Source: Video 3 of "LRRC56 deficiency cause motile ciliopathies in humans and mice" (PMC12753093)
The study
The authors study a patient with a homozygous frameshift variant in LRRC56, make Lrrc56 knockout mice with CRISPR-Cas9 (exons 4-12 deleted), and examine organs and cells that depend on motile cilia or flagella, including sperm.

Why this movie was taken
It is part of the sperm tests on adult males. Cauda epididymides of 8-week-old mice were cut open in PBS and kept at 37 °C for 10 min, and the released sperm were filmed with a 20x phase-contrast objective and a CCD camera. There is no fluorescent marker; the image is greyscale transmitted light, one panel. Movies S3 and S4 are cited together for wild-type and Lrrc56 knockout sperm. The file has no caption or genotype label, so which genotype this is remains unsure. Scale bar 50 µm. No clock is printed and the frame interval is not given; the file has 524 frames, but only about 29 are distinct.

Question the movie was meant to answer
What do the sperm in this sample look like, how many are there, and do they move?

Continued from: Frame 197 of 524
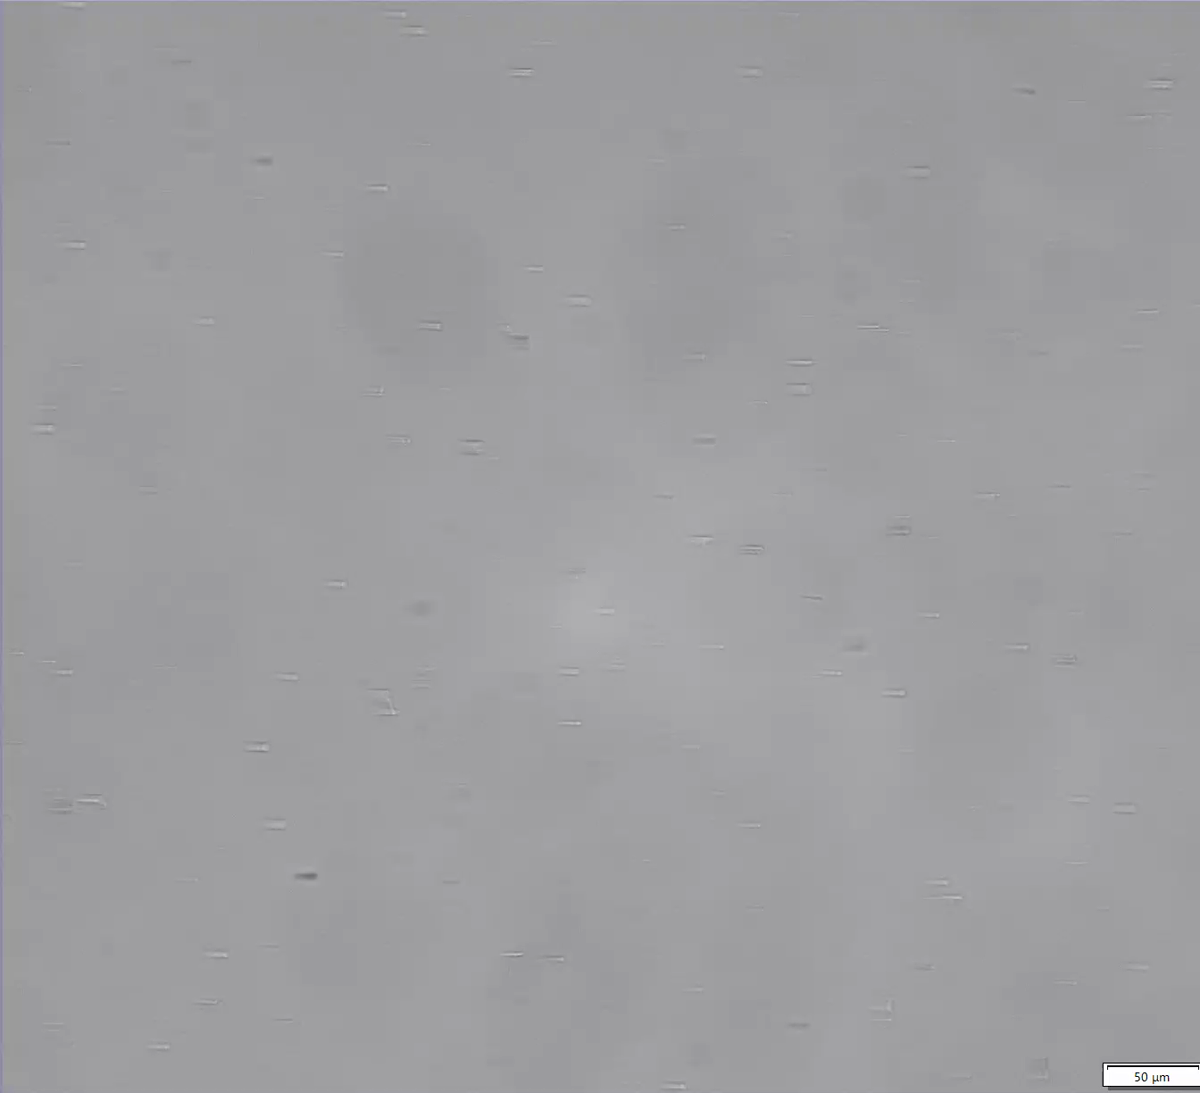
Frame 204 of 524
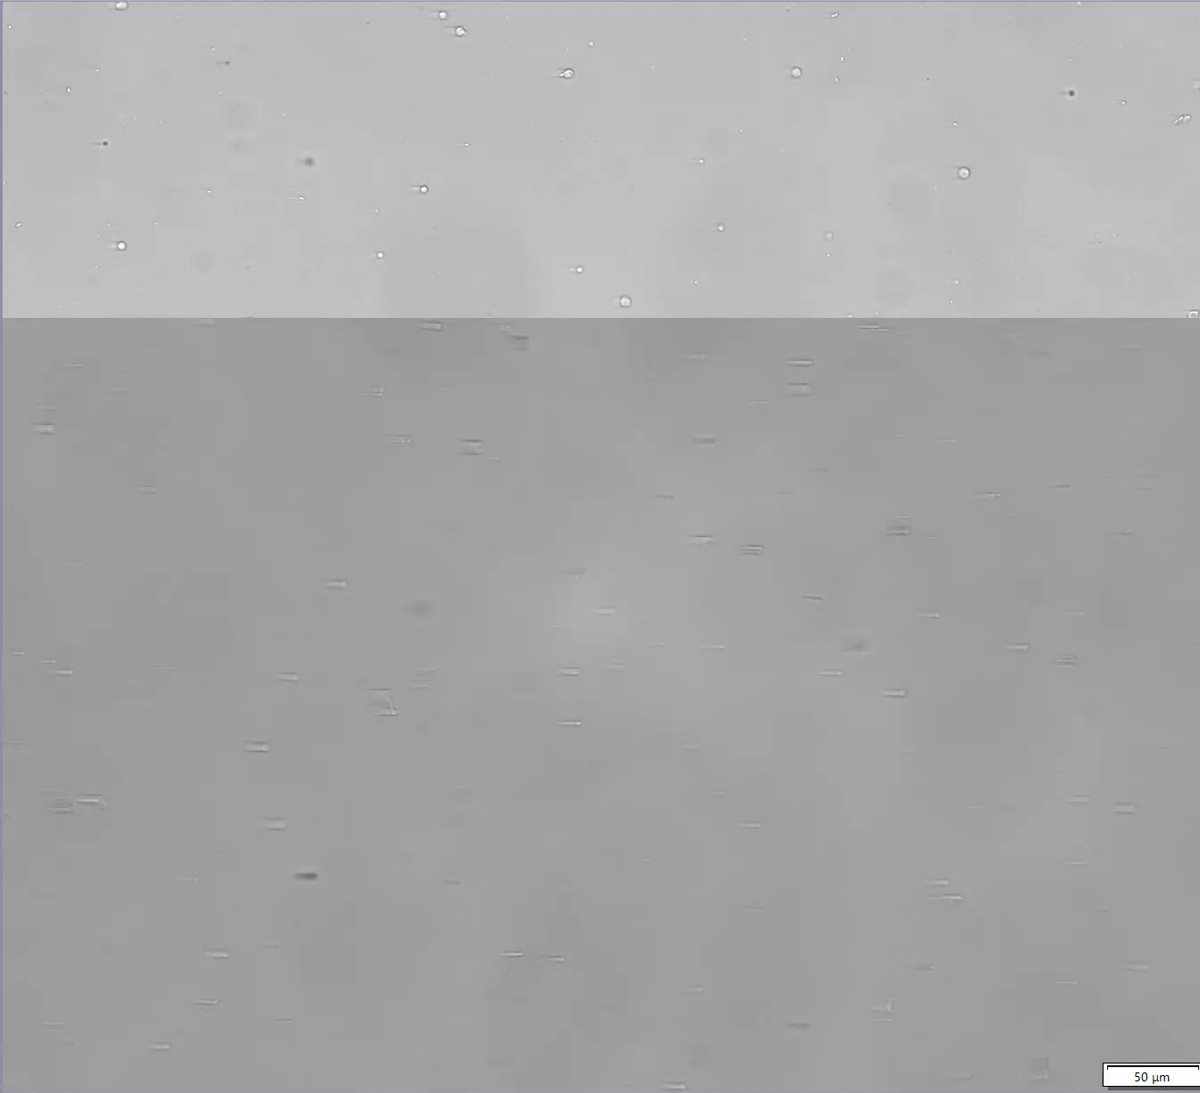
The sperm give no new sign of self-propulsion, but only the upper part of the field, somewhat over a quarter, has updated; the rest repeats the previous image and says nothing about stillness. In the updated part, round bodies, specks and defocused objects all moved about 25 µm further the same way with their spacing kept, so the stage carried them and no independent swimmer stands out.

The smears there have now resolved mainly into round, refractile bodies of about 3-7 µm and finer particles, with no clear sperm bearing a long tail. One small elongated body, roughly 10 µm long, could be a fragment or a detached head. This supports the earlier impression that intact sperm are scarce and outnumbered by what are probably shed germ cells, residual cytoplasm or blood cells. The knobbed body and the bent trace lie in the unrefreshed part, so their tails and any beating remain unreadable.

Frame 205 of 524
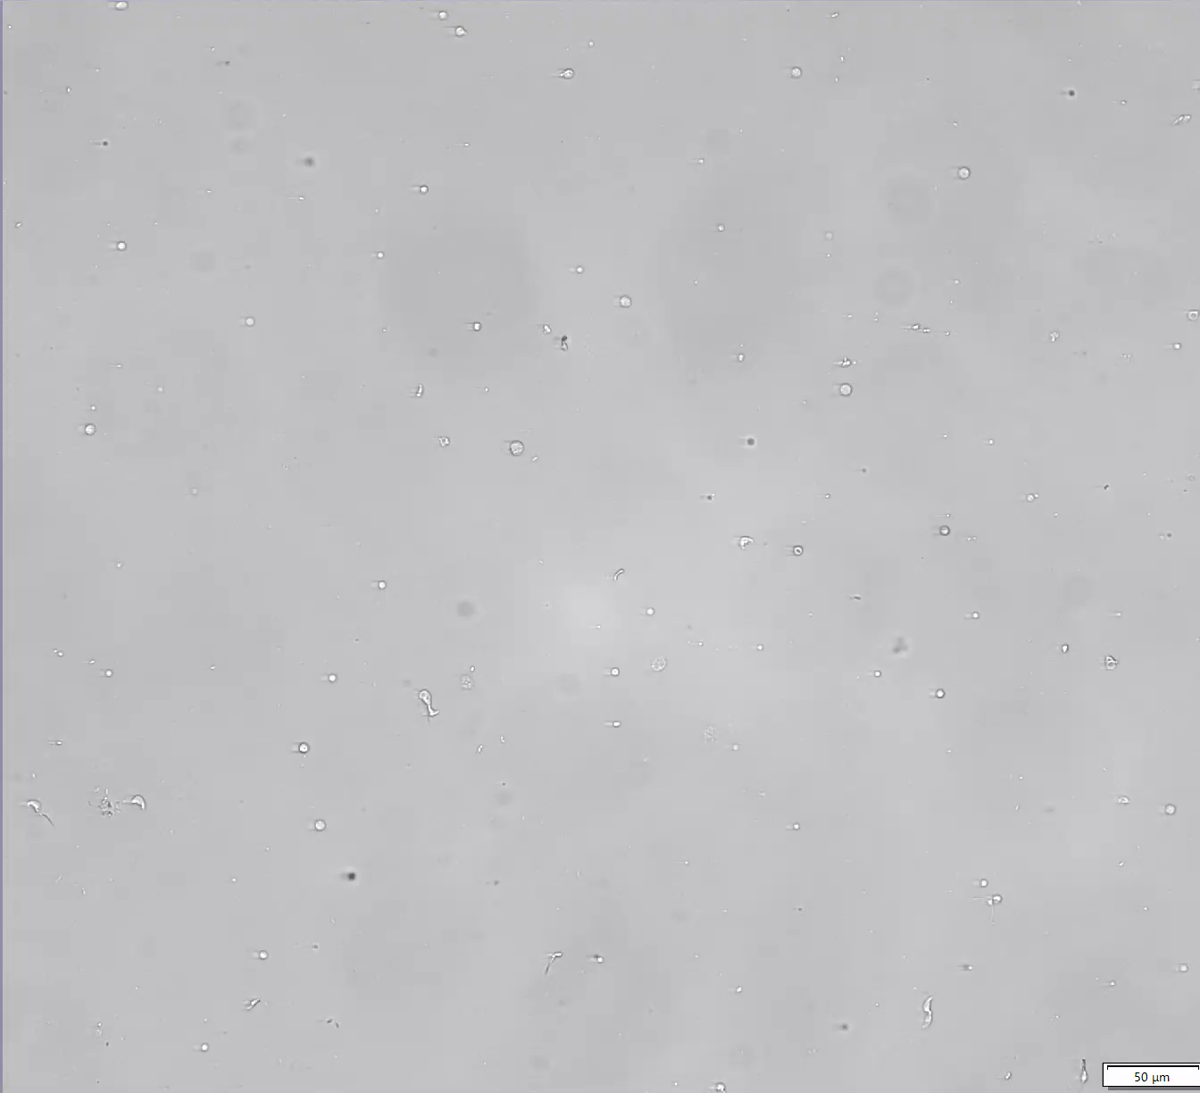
The sperm still show no propulsion of their own. The rest of the field has now updated, and the knobbed body, round bodies and defocused specks there have moved about 25 µm the same way as the upper part, so the stage carried them. No traceable sperm-like body departs from this shared shift.

The clear view resolves the bent trace into a crescent roughly 8-10 µm long beside a granular cluster, with no evident tail; it may be a detached or tailless head. Another crescent just entering the field has a thin, kinked filament, about 20 µm in all, which could be a short or broken flagellum. The knobbed body keeps its narrow waist, and a few other slender or hooked bodies span only about 10-20 µm. None bears a normal-length tail.

Defective tail assembly remains plausible, but bare crescents also allow weak head-tail attachment or breakage. The newly resolved cells cannot yet be judged for beating.

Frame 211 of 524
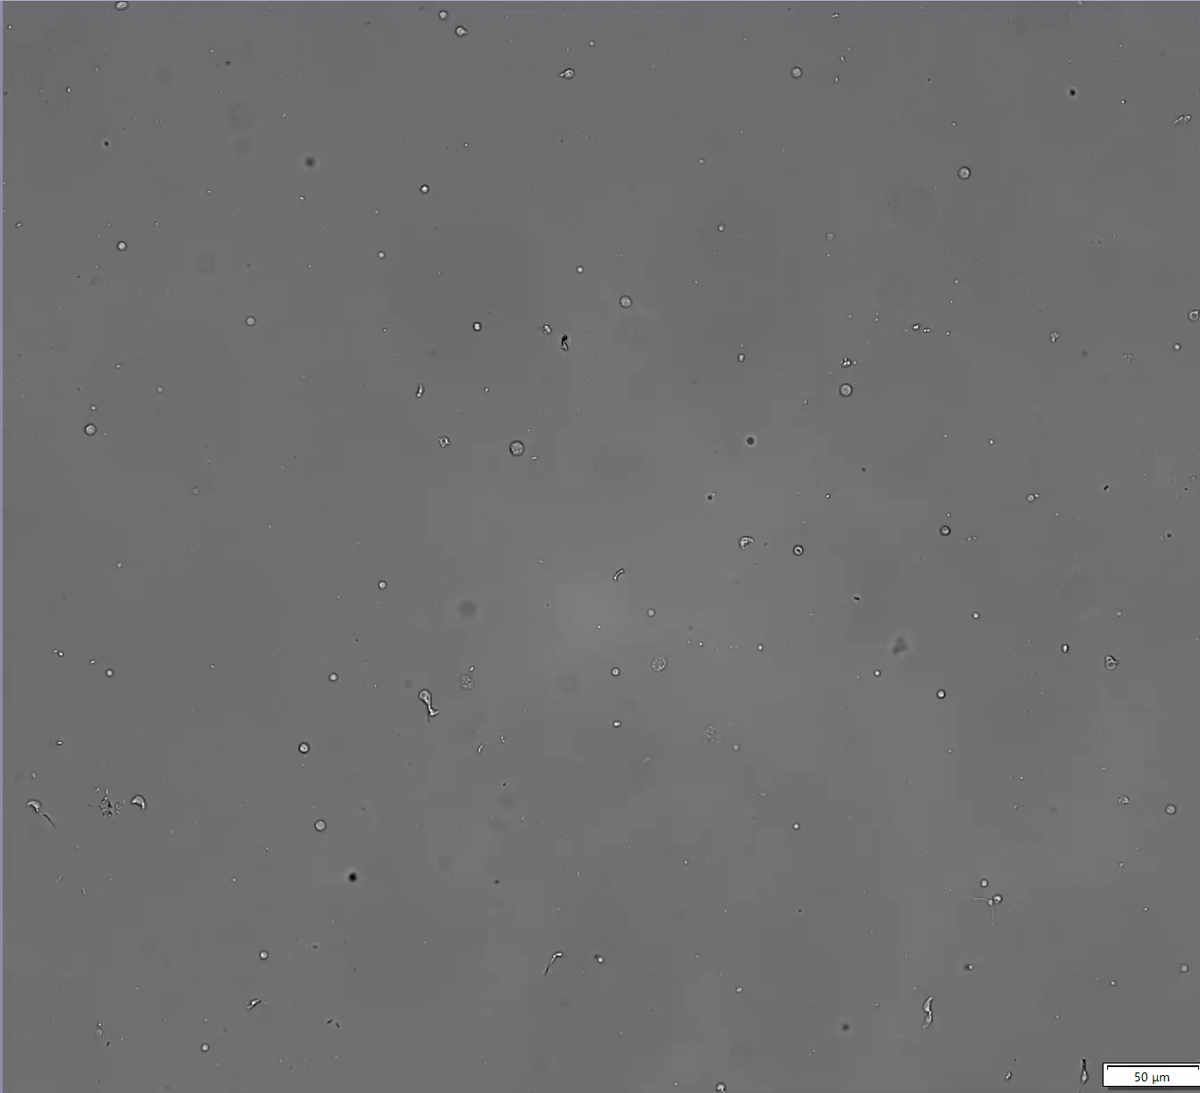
The sperm in this newly reached area also show no beating, now that the stage has stopped and they can be judged. The crescent with the kinked filament, the bare crescent beside the granular cluster, the knobbed body and the slender hooked cell all keep their place, bends and head angle, apart from a residual shift of about a micrometre shared with round bodies and debris. The darkening affects cells and medium alike, so it is lighting.

The kinked filament lines up with its crescent but looks thin or interrupted where they meet. If it is a flagellum, its neck or midpiece may be weak or partly broken, which would also help explain the bare crescents. Faulty tail assembly could produce such fragile junctions, but so could damage during release. The interval is short, so slow or intermittent twitches could be missed, and cell death or sticking to the glass remains possible.

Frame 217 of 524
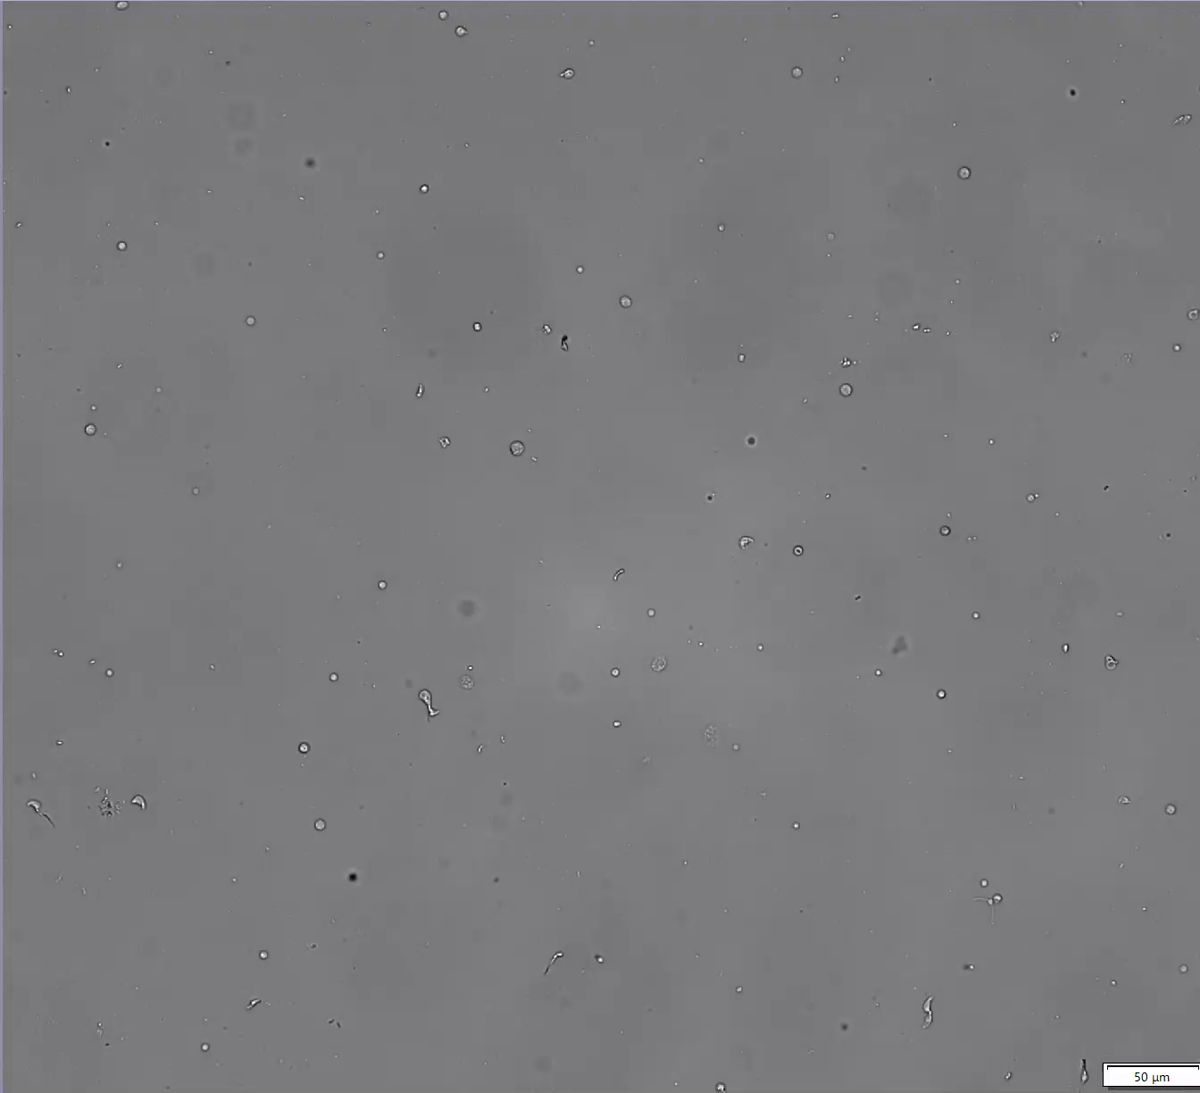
The sperm show no beat while the stage is still, so this adds a short stretch of direct observation in the new area. The crescent with the kinked filament, the bare crescent and the knobbed body keep their head angles and bends, with no sign of a dynein-driven wave. The slender hooked cell may be the exception: it turns by about five degrees. A free cell drifting or tumbling in the fluid would turn this slowly, so a beat is unlikely, and this cell is probably not stuck to the glass. Meanwhile a few of the smallest particles, including a dark rod, shift or turn by about a micrometre, probably by thermal motion, so the fluid around the sperm is still mobile. The slight brightening affects cells and medium alike.

One limit remains at the thinnest structures. A pair of round bodies bears hair-thin filaments, one of which looks more distinct now, but that difference is near the limit of visibility and cannot be called movement. If these are bare axonemal fragments, a faint twitch could be missed. Death and motor or assembly failure remain unresolved, as does sticking to the glass for the cells that do not turn.

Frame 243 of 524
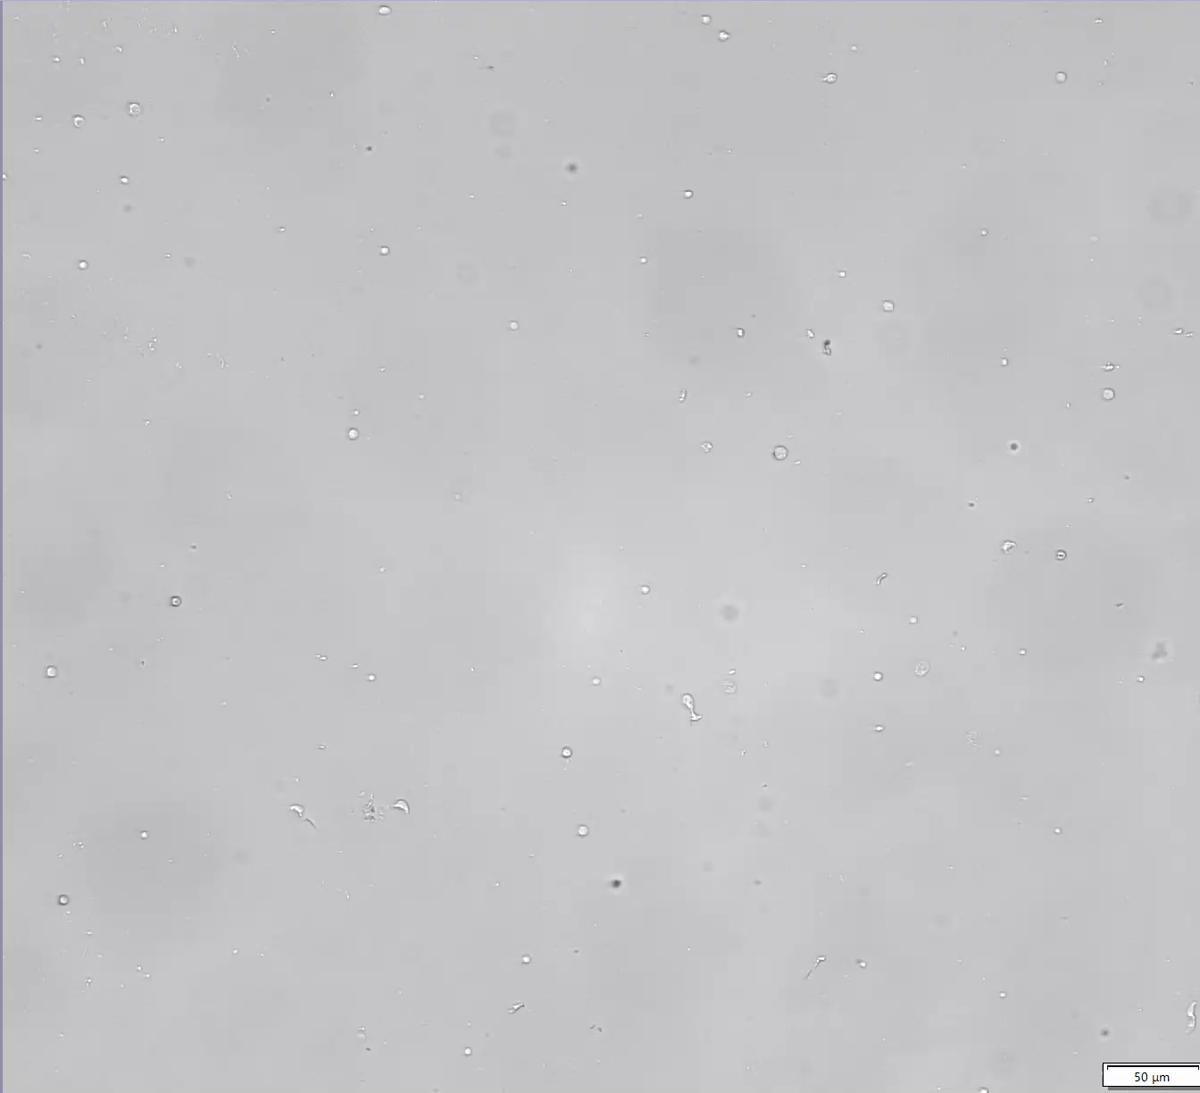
The sperm again travel only as passengers, with no sign of swimming. The stage swept so fast partway through that every cell blurred out. Once they are visible again, the crescent with the kinked filament, the bare crescent, the knobbed body and the slender hooked cell have all shifted about 145 µm, matching round bodies and defocused specks to within a micrometre or two. The crescents, the filament and the knobbed body keep their orientation and bends, which fits tails that generate little or no force, although a beat during the blur would be missed. The slender hooked cell has turned slightly further, its tail swinging by some 5-10 degrees; it turns before the sweep as well, which looks more like slow passive tumbling than a beat. The fluid moved with the slide, so the shared shift does not show that the other cells are stuck to the glass.

The filament still lies at the same angle but looks more clearly separated from its crescent; the brighter, low-contrast image could hide a thin link, so this is not a new break. The new strip contains round bodies, fine particles and at most a hair-thin thread under 10 µm, with no clear sperm. Intact sperm therefore remain scarce, whether from poor production, breakage or uneven spread.

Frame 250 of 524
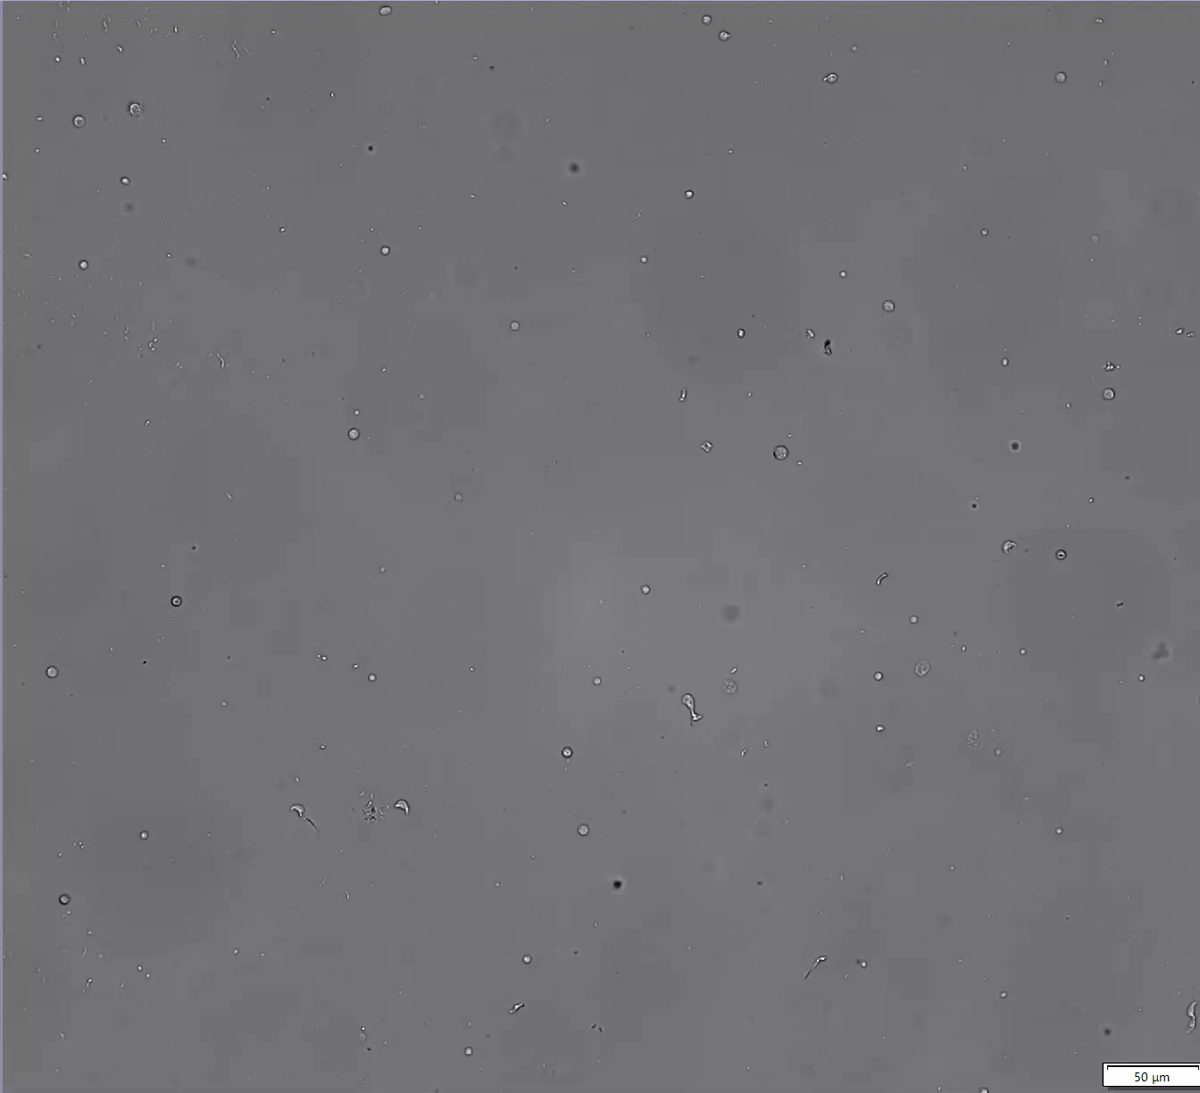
The sperm remain motionless now that the stage has stopped. The crescent with the kinked filament, the bare crescent, the knobbed body and the slender hooked cell keep their bends and head angles, sharing a shift of under a micrometre with the round bodies. No dynein-driven wave is visible, though a slow or intermittent twitch could be missed. The darkening affects cells and medium alike.

Improved contrast shows the filament reaching almost to the end of its crescent, so the wider gap seen before was mostly a loss of visibility. The pair is therefore more likely to be one sperm with a head and a short tail, about 20 µm overall, joined by a thin or kinked neck. A fragile junction or partial break is still possible.

The newly exposed area holds round bodies, fine particles and several hair-thin threads under about 10 µm, but no clear sperm. The threads could be flagellar fragments, which would fit tail breakage or poor assembly, but they could equally be other debris.

